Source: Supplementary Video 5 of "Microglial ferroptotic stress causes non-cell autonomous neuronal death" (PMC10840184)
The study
The authors use cultures of mouse microglia, astrocytes and neurones, human spinal cord tissue and a mouse model of amyotrophic lateral sclerosis to study ferroptosis, a form of regulated cell death that involves iron and lipid peroxidation.

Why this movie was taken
It tests the small copper compound CuII(atsm) in live mixed glial cultures (primary mouse microglia plus astrocytes) treated with RSL3, an inhibitor of the enzyme GPX4. Columns: Control, RSL3, RSL3 + CuII(atsm). Rows: microglia (magenta, Dylight 649-labelled isolectin); lipid peroxidation (yellow, the sensor C11-BODIPY, oxidised relative to reduced form); nuclei of both cell types (blue, Hoechst-33342); merge. The methods give 100 nM RSL3 and 2 µM CuII(atsm) as the usual doses for live imaging. Dyes were added 15 min before treatment and imaging. The printed clock runs from 00:30 to 06:00, apparently hours:minutes, in 12 frames, so about 30 min apart. A scale bar is drawn; its length is not given for this movie.

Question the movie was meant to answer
How do the lipid peroxidation signal and the appearance of the cells compare over time among the three conditions, and in which cells is any signal found?

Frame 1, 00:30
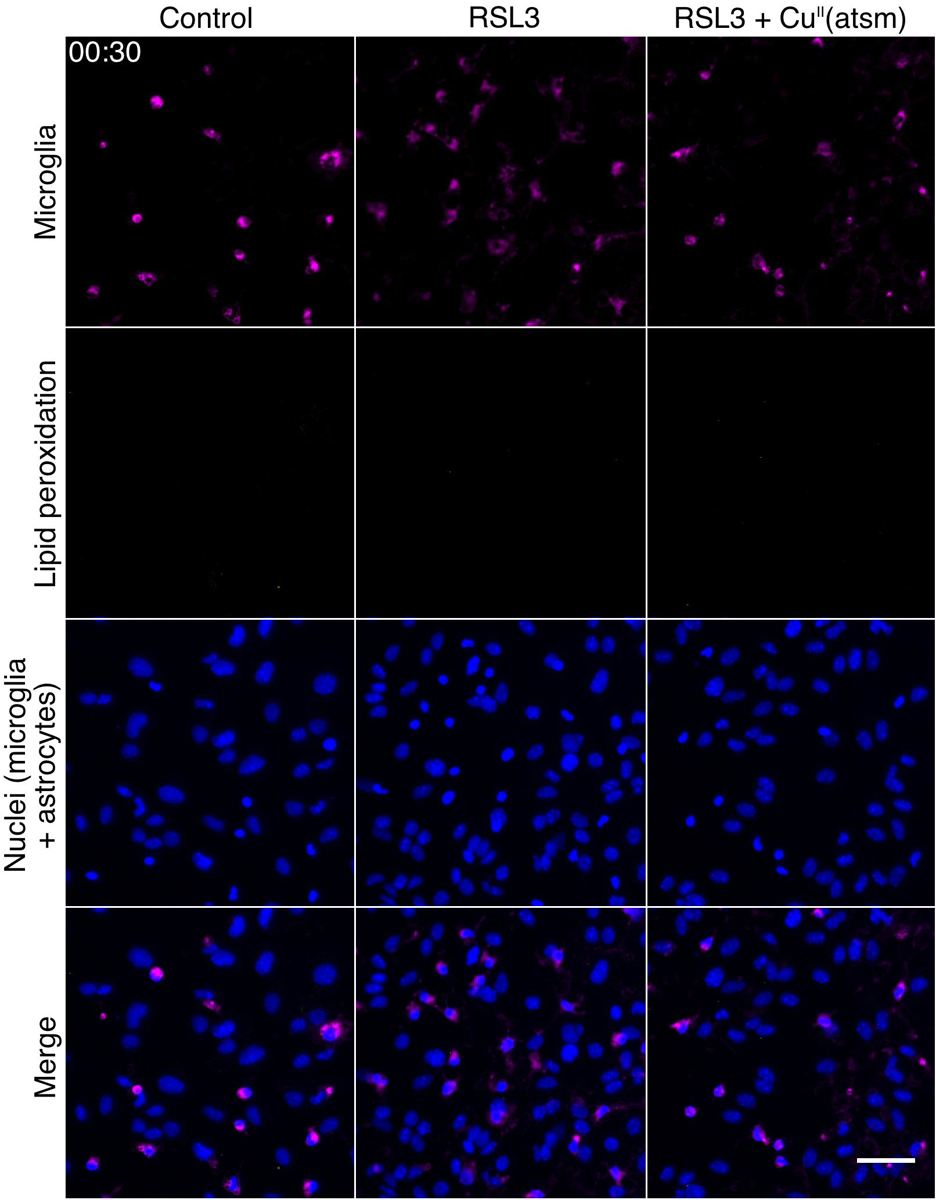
This is a mixed glial culture in which isolectin-labelled microglia live among unlabelled astrocytes. Glial membranes are rich in polyunsaturated phospholipids, which iron-driven radical chemistry readily oxidises. GPX4 normally uses glutathione to reduce the resulting lipid hydroperoxides to harmless alcohols before they seed chain reactions. RSL3 removes that defence, so peroxides can build up until membranes fail, which is ferroptosis. CuII(atsm) has been reported elsewhere to trap lipid radicals, so it might stop the chain even with GPX4 disabled. The movie can also show whether microglia and astrocytes differ in vulnerability, since their iron load and antioxidant reserves probably differ.

At 30 minutes, membrane oxidation is still minimal in all three cultures: C11-BODIPY gives almost no oxidised signal, even with RSL3. Any GPX4 block has therefore not yet produced detectable peroxidation, probably because residual antioxidants still hold. Both populations look intact. Isolectin surrounds mostly small, compact, bright nuclei, while the larger, dimmer oval nuclei without it are presumably astrocytic. The RSL3 field holds more microglia, several with fine processes, whereas control microglia are mostly rounder. With so little else changed, this more likely reflects field-to-field variation than a drug effect, so each culture is best compared with its own start.

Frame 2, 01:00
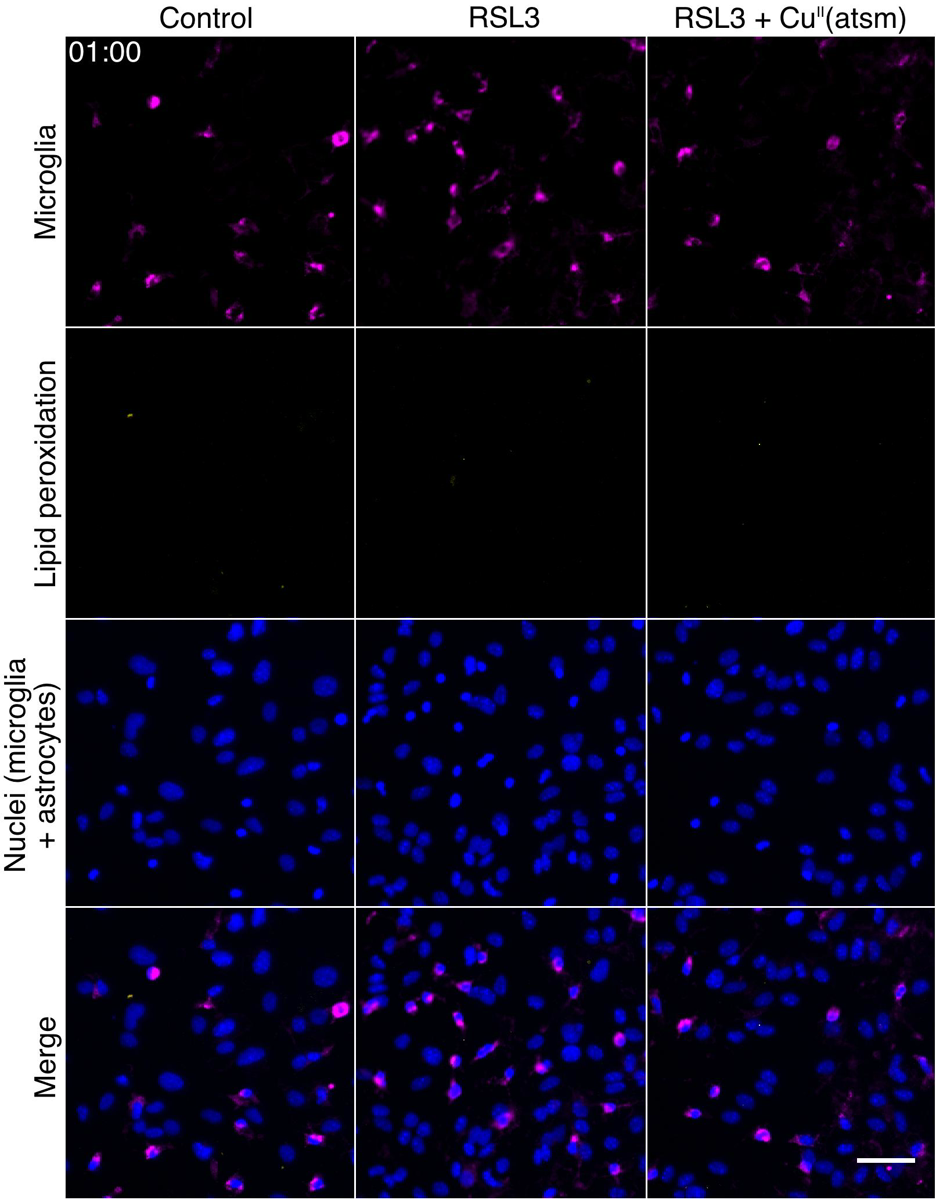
Microglia in all three cultures remain motile and keep reshaping, while membrane oxidation stays close to baseline. Many isolectin-labelled cells and their small nuclei shift or change outline over the half hour, and one RSL3-treated microglia now has a stretched body and nucleus, as in a crawling cell. The larger, presumably astrocytic nuclei hardly move, as expected of a spread, anchored layer. Such movement requires working actin and ATP, so GPX4 inhibition has not yet visibly disabled these cells.

Several control microglia now show short processes while another is round and intensely labelled, supporting the view that the earlier shape differences were not a drug effect. Brighter isolectin in some cells probably reflects continued binding and endocytosis of the lectin.

Oxidised C11-BODIPY appears mostly as isolated specks, the brightest of them in control and with CuII(atsm). The one exception is a weak patch over a single small, compact RSL3-treated microglia, which may be the first cell whose defences are slipping. It is close to background, so it needs confirming. Lipids in the other RSL3-treated cells are probably still within their remaining antioxidant capacity, and there is no difference yet for CuII(atsm) to reveal.

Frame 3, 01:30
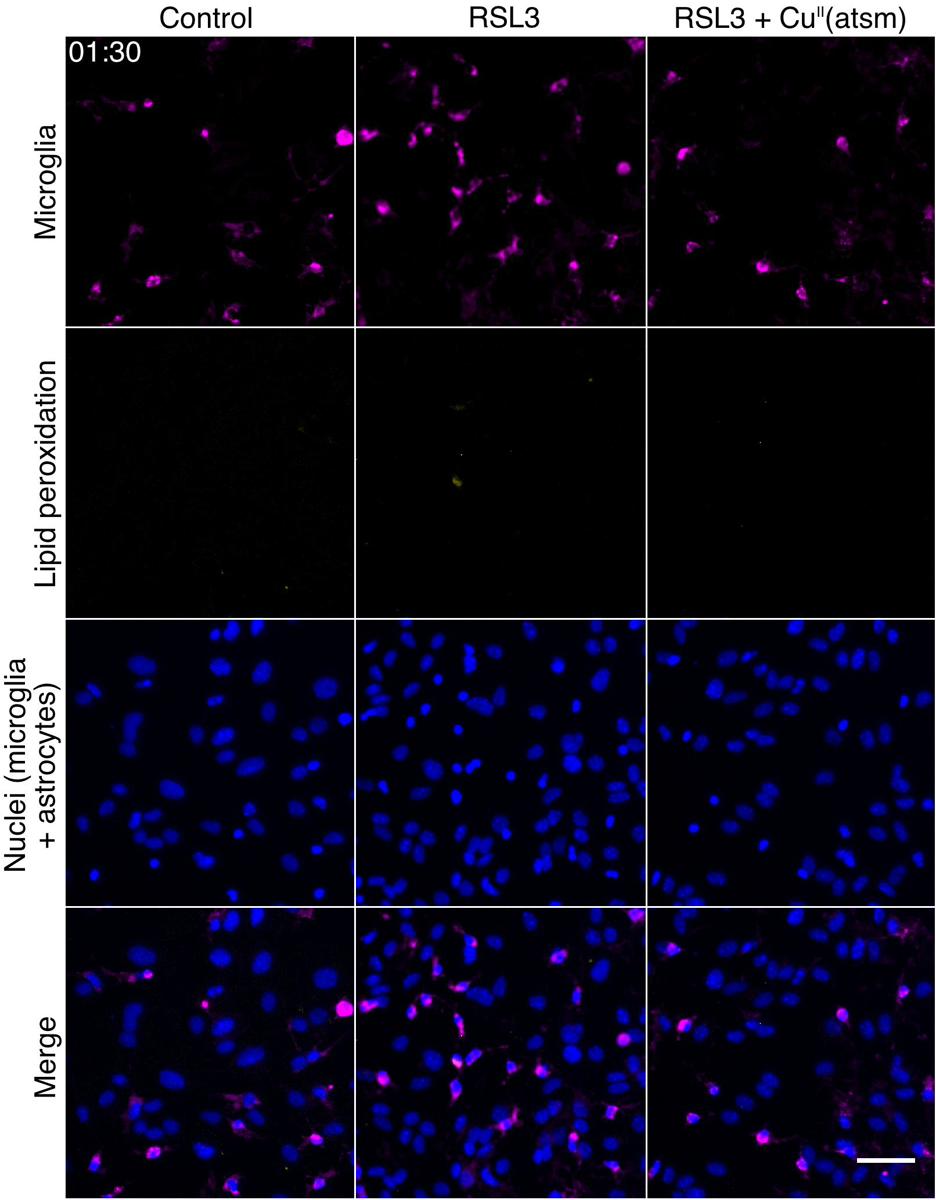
Membrane oxidation is now unmistakable in RSL3-treated microglia. Oxidised C11-BODIPY forms a small patch over one isolectin-labelled cell and a fainter one over another, while no comparable patch appears in control or with CuII(atsm). The stronger patch belongs to the compact microglia that carried a weak signal at 01:00, which therefore was a true early focus. By contrast, the bright control speck has gone.

With GPX4 blocked, peroxides probably exceed the remaining defences first in individual cells, perhaps those with more labile iron or less glutathione, and each lipid radical then propagates the chain. Two cells are too few to establish microglial vulnerability or CuII(atsm) protection.

Oxidation precedes any obvious cell loss: nuclei remain intact and many RSL3-treated microglia still reshape their processes. One has become rounder and more evenly labelled, but so has a control cell, so rounding alone does not indicate ferroptosis.

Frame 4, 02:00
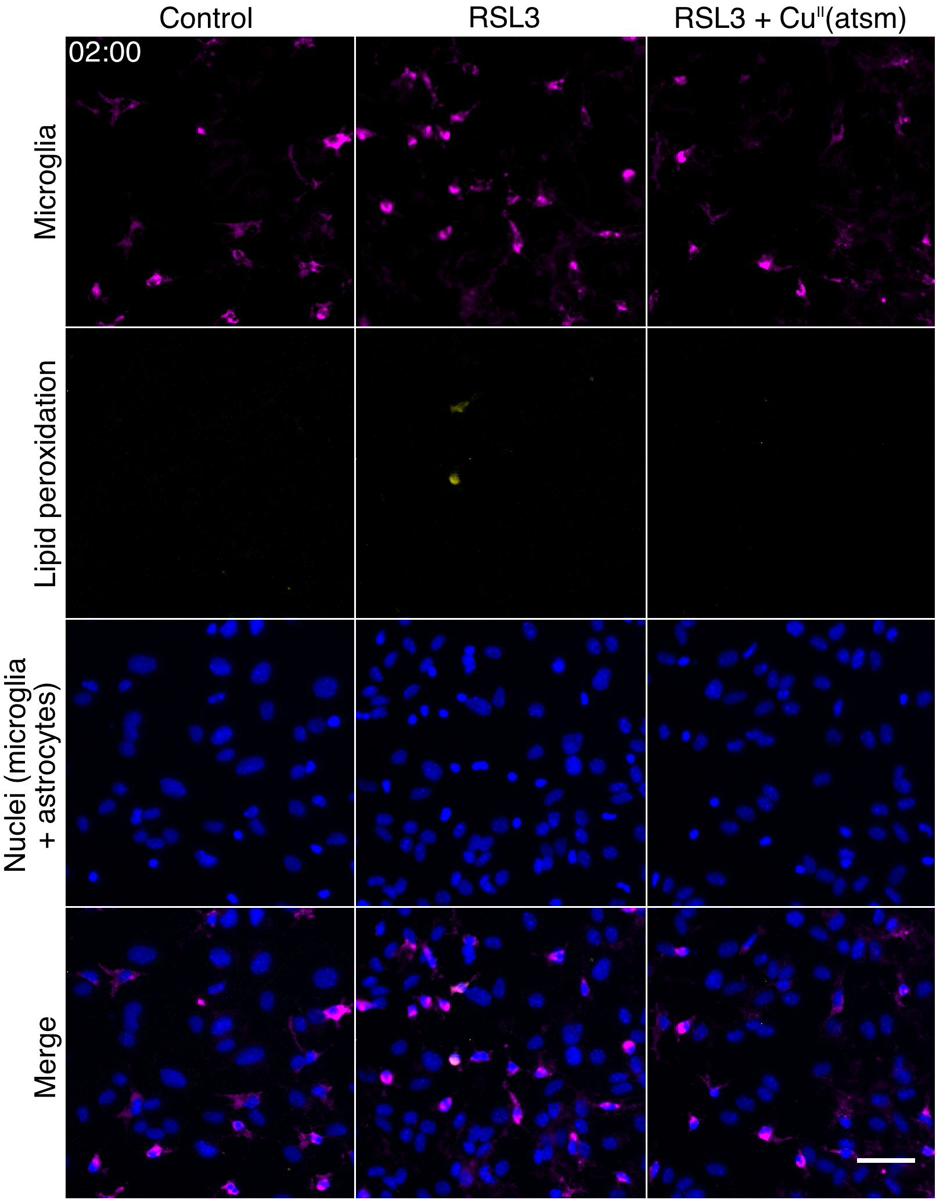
Lipid oxidation is now advancing within the same two RSL3-treated microglia rather than recruiting new cells. Oxidised C11-BODIPY has strengthened in both, and in the upper cell it extends through the soma into a process, so the sensor is oxidised across much of the cell. This fits a self-propagating chain: without GPX4, accumulated hydroperoxides react with ferrous iron to make new radicals that attack neighbouring lipids.

The two cells differ in shape. The lower one has been a small, compact body since before its signal appeared, so it cannot show whether oxidation or rounding comes first. The upper one keeps its processes, so substantial oxidation can precede rounding. Rounding may mark failing adhesion or cytoskeleton, but the large round control microglia has now spread again, showing that rounding can be reversible. Both oxidised cells retain nuclei and isolectin label, so death is not evident.

Neighbouring microglia and the presumed astrocytes remain without clear signal. Control and CuII(atsm) cultures show only specks, which is consistent with protection but still rests on two RSL3-treated cells.

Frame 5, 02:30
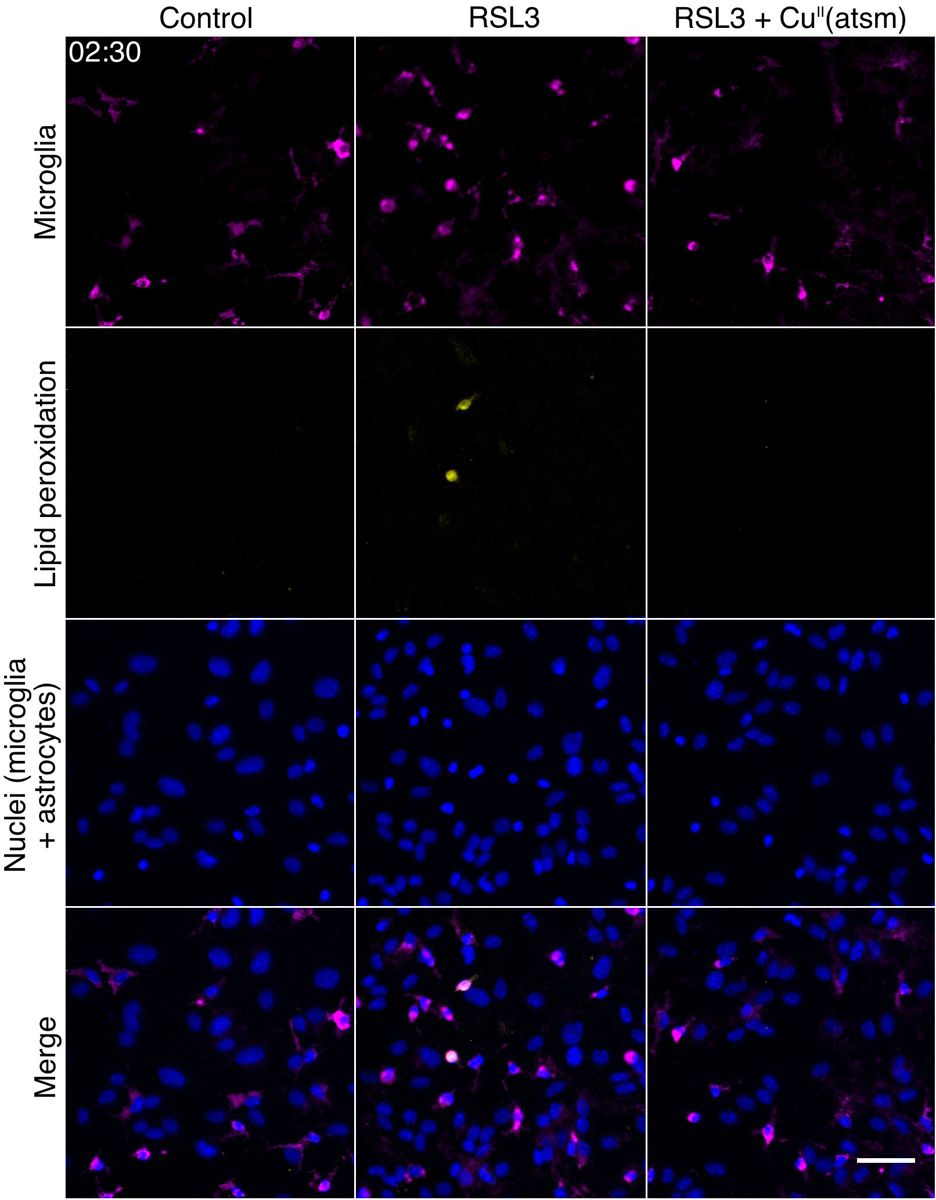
The upper of the two oxidising RSL3-treated microglia is now following the lower one toward a compact shape, with oxidation leading and rounding following. Its C11-BODIPY signal has strengthened while its branched outline has drawn into a smooth, tapered soma with a short process. The lower cell is fully round, with isolectin and oxidised sensor covering the whole cell, nucleus included. Peroxidised membranes probably disturb adhesion, ion balance and actin; in fibroblasts treated with RSL3, lipid oxidation likewise precedes rounding (PMC8167089). Both cells keep nucleus and label, so rupture is not shown.

Recruitment may be starting: very faint oxidised signal now overlies a few other microglia that kept processes or normal bodies, which would suggest each cell exhausts its defences on its own schedule. An equally faint patch has neither isolectin nor a nucleus beneath it, so its owner is unknown. All of these are near background and need confirming.

No clear signal maps to the presumed astrocytes. With CuII(atsm), microglia keep extending processes and only fixed specks remain, as in control, consistent with the radical chain being held back.

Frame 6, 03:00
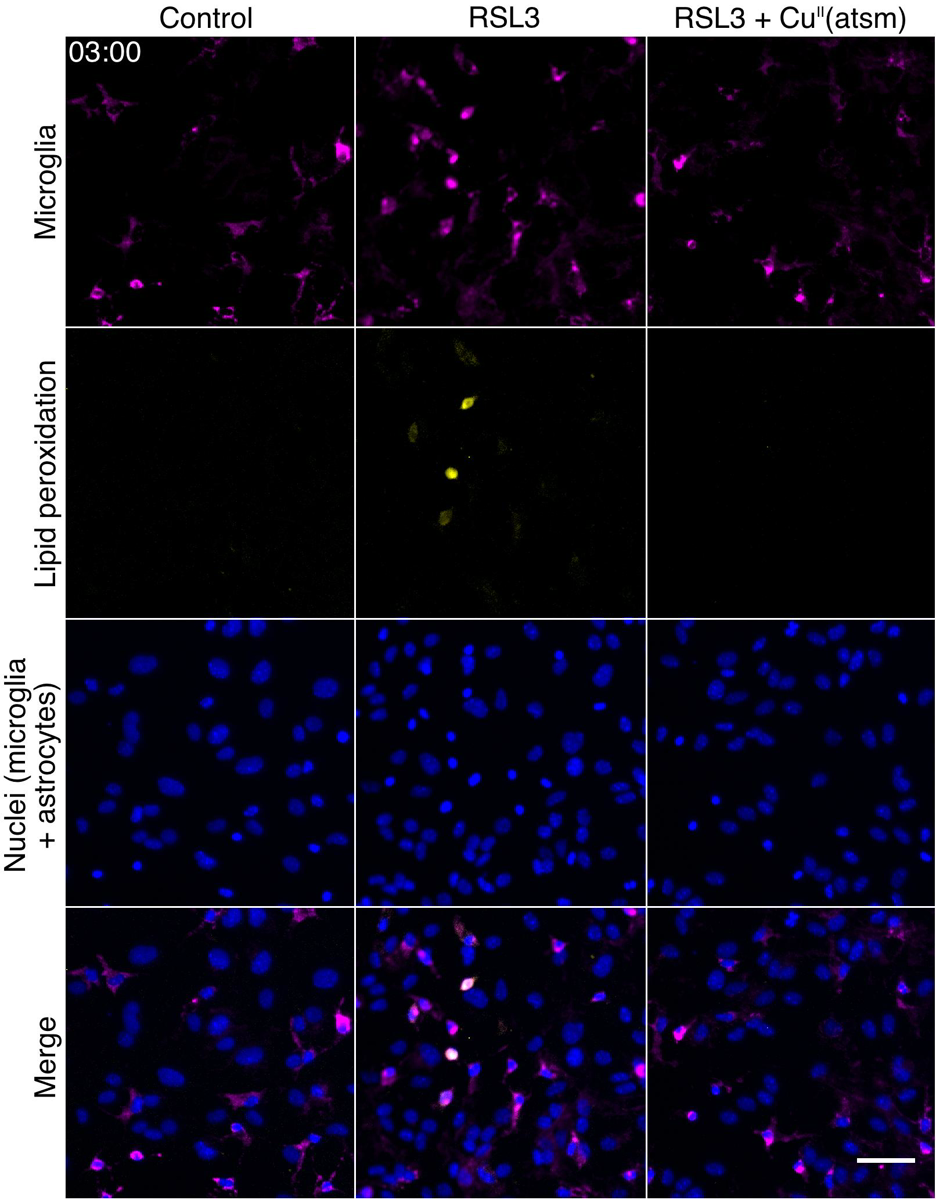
Oxidation is now recruiting further RSL3-treated microglia, confirming the faint signals suspected at 02:30. A third cell, just below the round one, is clearly positive. Oxidised C11-BODIPY also outlines a process-bearing microglia near the top and another to the left, and is barely detectable over a few more. The newcomers keep tapered or extended shapes while the first two cells remain bright and compact, which supports oxidation preceding contraction.

The staggered onset suggests that each cell reaches its own threshold, probably set by labile iron, glutathione and other antioxidants. The positive cells are scattered, and a strongly isolectin-labelled microglia close to the round cell stays negative, so simple spread by proximity is not evident.

The presumed astrocytes show no clear signal, and no nuclear loss is visible. A control microglia has rounded without oxidation, again separating rounding from peroxidation. With CuII(atsm), microglia still reshape without cell-shaped signal; as RSL3 recruitment widens, this contrast more strongly suggests protection.

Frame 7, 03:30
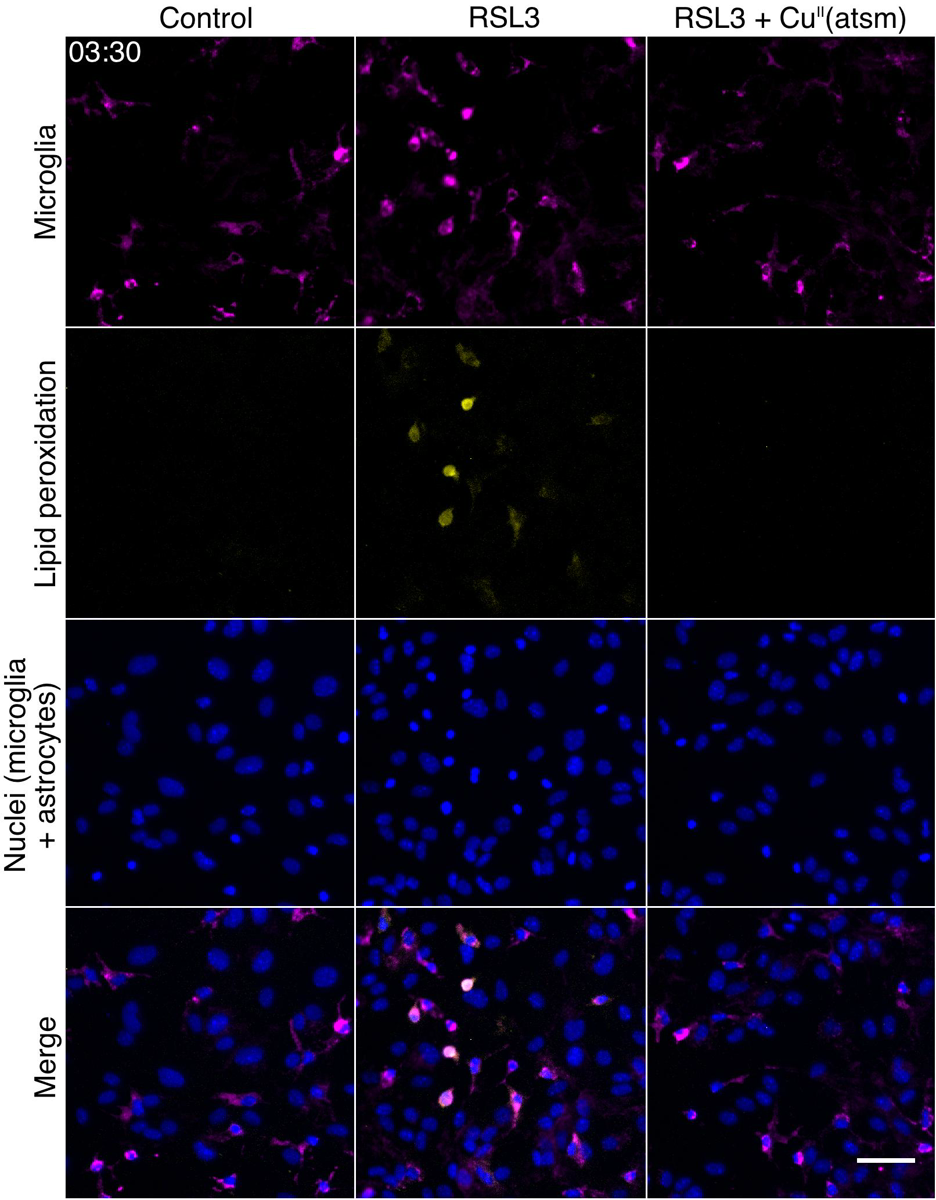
RSL3-treated microglia are now oxidising as a population, roughly ten rather than a few. The faint cells of 03:00 have strengthened, including a process-bearing cell low in the field. A microglia far to the right, barely detectable before, now shows oxidised C11-BODIPY along its body and processes. This delayed, scattered recruitment fits cells separately exhausting their peroxide-clearing reserves. The strongly isolectin-labelled neighbour beside the round cell still resists.

Rounding again follows oxidation: the first upper cell has become round with a small tail, and the left cell is compacting as its signal rises. In the earliest round cell, oxidised sensor is now uneven, with a bright core and dim fringe, perhaps from membrane blistering, but its nucleus and isolectin remain, so rupture is not shown.

The faint patch first seen at 02:30 is growing and still lacks an isolectin-labelled body, so astrocytic oxidation cannot be wholly excluded, but the presumed astrocyte nuclei look unchanged. CuII(atsm)-treated microglia still extend long processes without cell-shaped signal, which strengthens the case for protection.

